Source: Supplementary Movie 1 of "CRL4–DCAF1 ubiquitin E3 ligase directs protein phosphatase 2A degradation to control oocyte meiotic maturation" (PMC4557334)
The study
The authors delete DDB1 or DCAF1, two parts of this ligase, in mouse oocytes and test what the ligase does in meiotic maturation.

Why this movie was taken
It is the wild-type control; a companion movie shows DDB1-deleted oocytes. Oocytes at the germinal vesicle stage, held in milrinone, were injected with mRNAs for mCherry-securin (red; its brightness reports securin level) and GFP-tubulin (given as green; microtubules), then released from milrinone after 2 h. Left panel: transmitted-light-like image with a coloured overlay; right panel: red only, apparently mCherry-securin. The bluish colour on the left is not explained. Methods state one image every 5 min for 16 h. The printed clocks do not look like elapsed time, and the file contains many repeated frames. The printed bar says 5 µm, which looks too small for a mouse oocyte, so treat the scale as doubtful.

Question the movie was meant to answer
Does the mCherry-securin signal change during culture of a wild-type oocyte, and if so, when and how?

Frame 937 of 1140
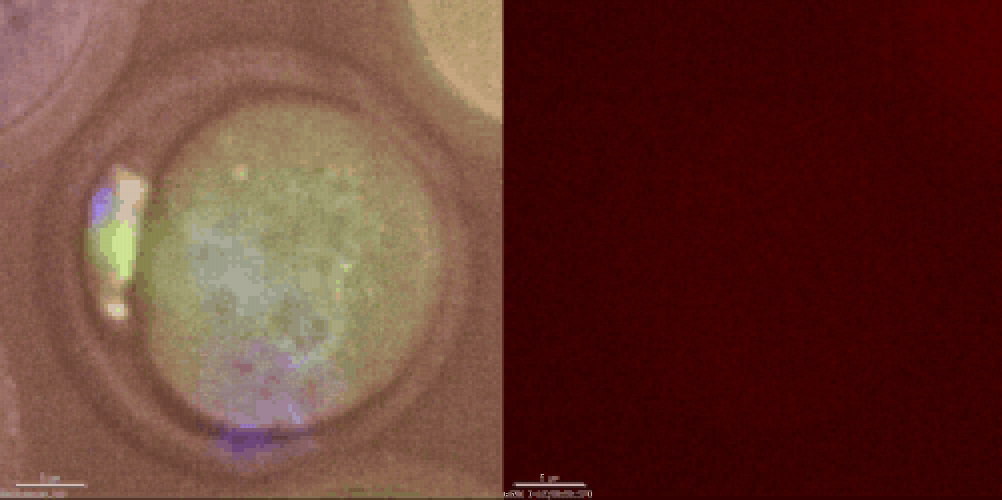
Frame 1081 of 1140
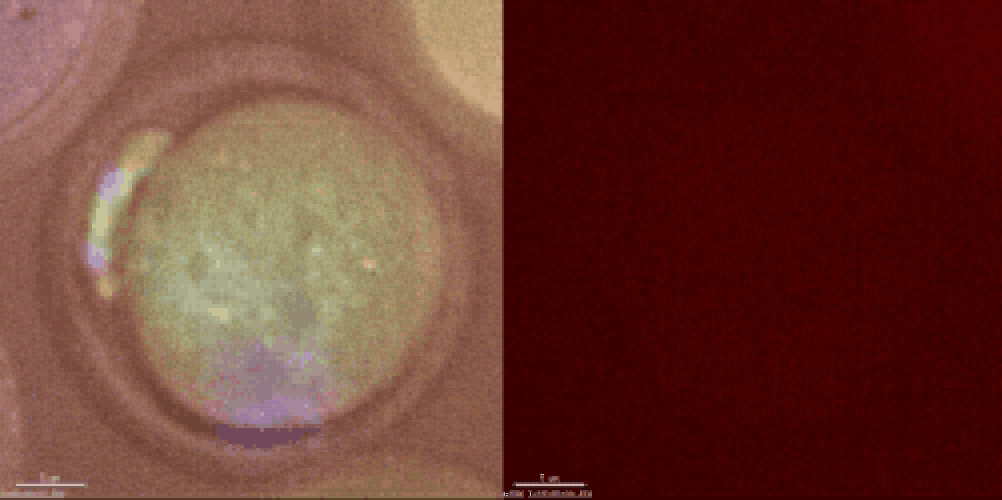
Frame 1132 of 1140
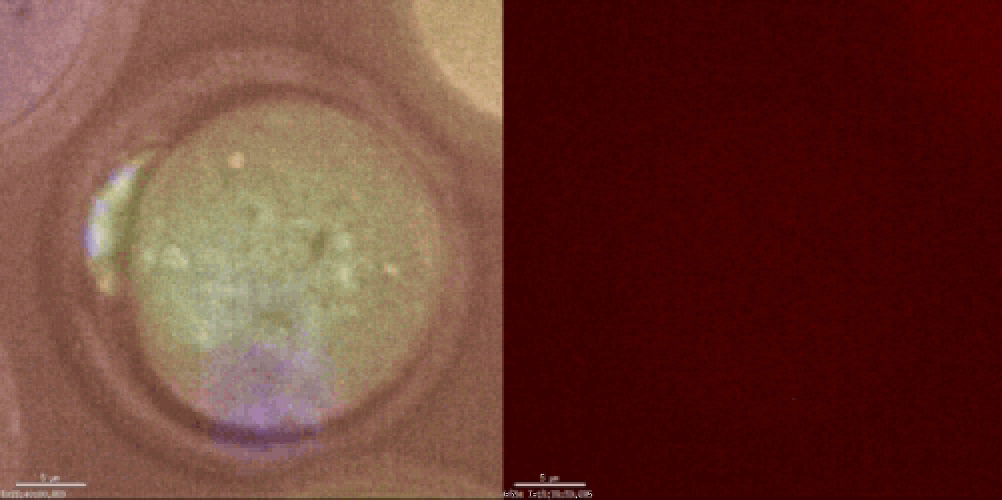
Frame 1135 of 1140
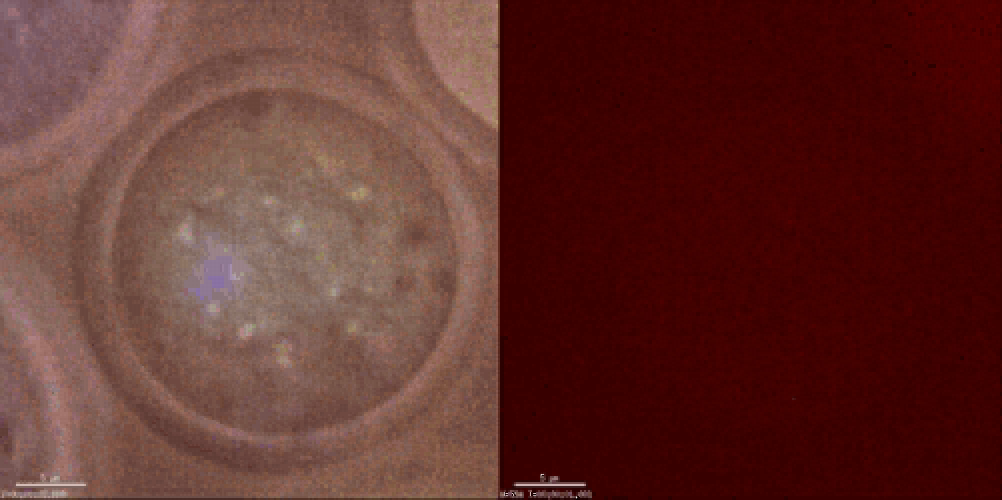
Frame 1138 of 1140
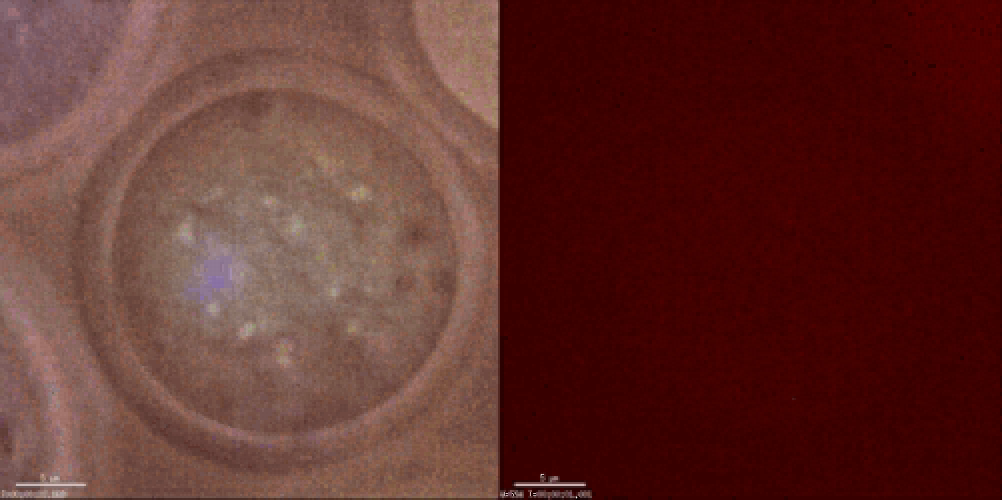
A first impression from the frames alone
Polar-body chromatin takes an anaphase-like arrangement: two patches flanking GFP-tubulin. At frame 1008 most of the chromatin-like label sits at one end of the polar body. At frames 1073 and 1081 two patches lie at opposite sides of a central GFP-tubulin lobe, like a small anaphase. By frames 1105-1132 several patches line the outer face. If sister chromatids are parting, the polar body may escape the arrest that holds its sister oocyte, perhaps because it inherited too little arrest activity. Rotation of a flat body with scattered chromosomes is at least as likely, as the notes say.

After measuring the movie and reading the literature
Polar body's DNA splits into two clumps
In one mouse polar body (the small cell an egg pinches off), about two and a half hours after it formed, the DNA-like label went from one clump to two with microtubules between them and then three, which resembles a tiny division but is at least as well explained by chromosomes scattering and turning in three dimensions.

The deciding test cannot be run: telling parted sister chromatids from scattered chromosomes needs kinetochores in three dimensions, and this file is a flat colour overlay of 1 polar body. What follows is one case.

After the first meiotic division the oocyte arrests at metaphase II. The question is whether chromatin in its small sister, the first polar body, parts as in an anaphase.

What is seen is real. With colours separated, one blue mass sits at the lower end of the polar body's tubulin at frames 995-1013. It broadens and dims, then resolves into two patches whose spacing grows from about 34 px at frame 1031 to 65 px at 1049 and then stays at about 62-75 px. The brightest tubulin lies between them and then fades from 70 to 46 units, while the oocyte's green is steady. From 1097 the upper patch splits, leaving three. Images are 5 min apart. The field is still, with shifts under 1 px. The same unmixing recovers the known meiosis I anaphase. The blue follows those chromosomes, so it is probably chromatin; the legend does not say so.

The pattern is more anaphase-like than the first reader's stills suggested. Against that reading: no plate lies across a spindle beforehand; a two-peak state at 917-929 was one again by 935; the mass slid about 40 degrees of arc at 965-995, so it moves freely; a third clump forms; no furrow is seen. Evidence on the two sets' equality is mixed: peak heights nearly match, but B-G integrals at 1073 differ about twofold. Evidence for focus loss is also mixed: total blue falls 41% in one window and 17% in a looser mask. Reduced arrest activity in the polar body is speculation; red there is too faint to use.

The companion movie cannot test it, since no polar body is seen. The source paper helps: in 1 wild-type still series (Supplementary Fig. 3) the polar body has one H2B spot at 10 h and spots at both ends of GFP-tubulin at 12 and 14 h, and 2 of 2 control polar bodies shown in Supplementary Fig. 4 have chromosomes strewn over tubulin. So the end arrangement is already printed, though the passages read do not discuss it. Ten searches of a limited collection found no open paper following PB1 chromatin this way.

Verdict: observation confirmed in 1 of 1; anaphase not established (about 20%). Dispersal with three-dimensional movement is likeliest (about 60%), also not proven. Only the 5-min sequence is new.

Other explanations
1) A real anaphase-like parting of chromatids, about 20%. For: one mass to two patches, spacing doubling then plateau, blue centred on tubulin at 1019-1031, tubulin between and then fading; 1 other wild-type polar body goes from one H2B spot at 10 h to spots at both ends at 12 and 14 h. Against: no metaphase plate seen before it; an earlier two-peak state became one again; upper patch splits again; patch integrals not consistently equal; no furrow. Deciding test, sister kinetochores in 3D, cannot be run on this file.
2) Rotation only, of an unchanged, already scattered set, about 17%. For: the body moves, and peaks dim at the transition. Against: the mass was compact (sd 3-5 degrees in most images 863-1013, up to 6.3 at 965-983), so a spread along the line of sight would have to persist.
3) Codec, colour or drift artefact, about 3%. Colour subtraction matters (B-G hid blue at 1025-1043), but two or more patches persist in every image from 1049 to 1133 (15 images) and the field is steady.

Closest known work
Nearest: PMC4557334 (source, opened): Supplementary Fig. 3 shows the same two-ended arrangement in stills of another wild-type oocyte, Supplementary Fig. 4 scattered chromosomes in 2 control polar bodies. What is left as new: only the 5-min sequence of one, two, three clumps in one polar body.
PMC5430445 (opened, passages): times first-polar-body degeneration by time-lapse and follows chromatid parting in activated MII oocytes; in the passages read it does not describe chromatids parting in PB1.
PMC3179692 (opened, passages): polar bodies designed for apoptosis; no PB1 chromatin tracking in the passage found.
PMC3220673 (opened, passages): cyclin B1 loss and polar-body extrusion; nothing on PB1 chromatin.
PMC6168559 and PMC9858517 (opened, word search only): no relevant passage on PB1 chromosomes.
PMC5454377 (abstract opening only): low securin and early sister separation in aged MII oocytes, not PB1.
From memory only: older reports that mouse first polar bodies can divide or part their chromatids; not found in ten searches, and PMC3164815 is not open, so a lead only.

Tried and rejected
B-G as chromatin signal: subtracts green and falsely empties frames 1025-1043. Polar-body mask by brightness: leaks onto the oocyte rim in many images, so its areas and lengths are not used. Securin in the polar body as an anaphase clock: too faint and stepped. Rolling from outline: not possible with this mask. Not run: a threshold-free blue total and B-R integrals per patch, so equality of the two sets rests on peak heights. Cannot be run here: kinetochore count, 3D tracking. Scale: printed bar not trusted, distances in pixels. DDB1 movie as control: no polar body seen.

